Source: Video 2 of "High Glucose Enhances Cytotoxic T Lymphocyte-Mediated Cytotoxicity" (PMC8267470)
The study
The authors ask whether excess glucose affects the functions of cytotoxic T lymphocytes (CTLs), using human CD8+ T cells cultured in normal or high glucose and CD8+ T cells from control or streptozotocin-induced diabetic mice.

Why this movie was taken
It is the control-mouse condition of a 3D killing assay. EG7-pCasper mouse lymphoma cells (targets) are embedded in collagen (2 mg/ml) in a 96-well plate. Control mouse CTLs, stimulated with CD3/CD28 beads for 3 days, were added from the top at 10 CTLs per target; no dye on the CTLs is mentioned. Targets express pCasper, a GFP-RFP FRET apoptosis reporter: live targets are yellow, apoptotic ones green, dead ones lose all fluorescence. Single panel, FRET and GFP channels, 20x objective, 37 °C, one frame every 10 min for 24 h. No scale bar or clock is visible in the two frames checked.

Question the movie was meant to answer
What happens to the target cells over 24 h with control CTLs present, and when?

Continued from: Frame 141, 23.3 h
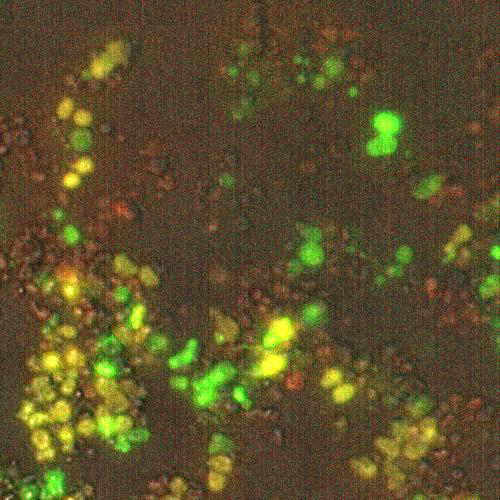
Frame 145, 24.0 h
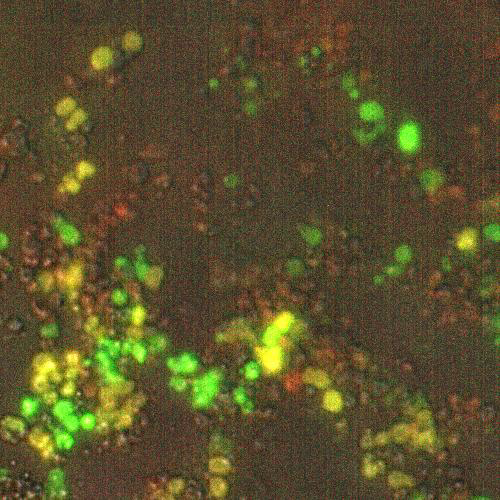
CTL killing probably breaks into the last large refuge, the left column of the lower-left cluster. These targets carry mostly intact reporter at 23.3 h, but one at the lower end is strongly GFP-positive by 23.5 h, another on the outer flank is turning by 23.7 h, and a compact group has converted by 23.8 h. Such a fast, local run fits several CTLs or serial killing, though the killers cannot be identified; the column's upper cells remain intact. On the cluster's upper flank, one of two adjoining targets converts and becomes irregular between 23.8 and 24.0 h, sparing its partner.

Older victims empty in parallel. One upper-right apoptotic body dims abruptly after 23.7 h to a hollow outline while its neighbour stays bright, and the dead cell within the upper-left line vanishes by 24.0 h beside live cells; both suggest membrane rupture. Small RFP-weighted or unlabelled bodies now crowd the emptied sites; such RFP-weighted material does not build up in targets imaged without CTLs, so they are probably remnants of dead targets, CTLs, or both.

The remaining upper-left and lower-right targets stay alive, although both groups have lost members. Intact reporter covers about two-thirds of its starting area, whereas targets without CTLs have more than doubled theirs, so control CTLs kill extensively but not completely in 24 h.

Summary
EG7 targets live, crawl and divide in collagen while undyed CTLs presumably migrate down to them. pCasper reports caspase cleavage as a loss of FRET with a rise in GFP, and membrane rupture as loss of signal. From 0 to 4.5 h, targets keep intact reporter, probe the matrix and probably divide, so clusters grow. The first clear apoptosis comes at 3.2 h and a probable second at 5.0 h; both are within the rate seen in the companion movie without CTLs. Conversions accelerate from about 9 h and become widespread by 12-15 h, moving through groups cell by cell. Growth still balances death until 12 h: intact reporter then covers about 1.5 times its starting area, as in the target-only movie, but afterwards falls to about 0.7 by 24 h while the target-only area reaches 2.2. Cleavage is often complete within one ten-minute frame, followed by blebbing, fragmentation or rounding. From about 12-14 h, apoptotic bodies empty while new targets convert. Late-spared groups are struck in turn: the lower-right cluster from 13 h, the upper-left line by 18 h, the upper-right group at 19.8-21.7 h and the lower-left column at 23.5 h. Some targets still survive at 24 h.

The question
Most affected targets die by apoptosis, with sparse background-like deaths before 9 h, a marked rise at 9-12 h and continued killing to 24 h; many then lose their reporter. One target at 19.2-19.3 h lost both signals at once and may have lysed without a caspase phase. The 0.0, 7.5, 15.2 and 24.0 h frames show the course: almost all intact, one clear conversion, widespread apoptosis, then many emptied sites with survivors. The target-only movie, with at most about five converted bodies at a time against roughly forty here, ties most deaths to the added CTLs. It does not show which cell killed which target, or by perforin or Fas; overlap, division and drift prevent an exact kill fraction. This movie alone cannot show any glucose effect. In the companion field with diabetic-mouse CTLs, conversions rise from about 6 h and few intact targets remain by 18 h, but single fields cannot separate glucose from CTL number or access.

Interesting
1. Apoptotic targets empty at very different times: the first holds GFP for over four hours, an isolated one for under two, others fade sooner, often abruptly. Confidence is moderate, because defocus can mimic loss. This may reflect variable secondary necrosis or additional perforin hits; a membrane-impermeant dye with z-stacks would test it.

2. Killing follows a lag of about 9 h, then runs locally between neighbours. The pattern is fairly certain; its cause is not. Slow infiltration, serial killing or local death signals could explain it, as could accumulating sublethal hits, described for solid-tumour targets but contrasted with all-or-none killing of B lymphoma cells (PMC8410835). With human CTLs in collagen, embedding the CTLs beside the targets gave similar killing to adding them on top (PMC8416057), so access need not be the only delay. Dyed CTLs, tracked in 3D with target calcium reporters, plus perforin or Fas blockade, would separate these.

3. Small RFP-weighted or unlabelled bodies gather around dying groups. The RFP-weighted area triples, mostly after 18 h, yet stays flat in the target-only movie. Some lie where dead targets lost GFP, so they include remnants; others could be recruited or proliferating CTLs (low confidence), and CD8 labelling would decide. Some survivors still divide near 21.5 h. They may be inaccessible or resistant; re-exposing recovered survivors to fresh CTLs would distinguish these.

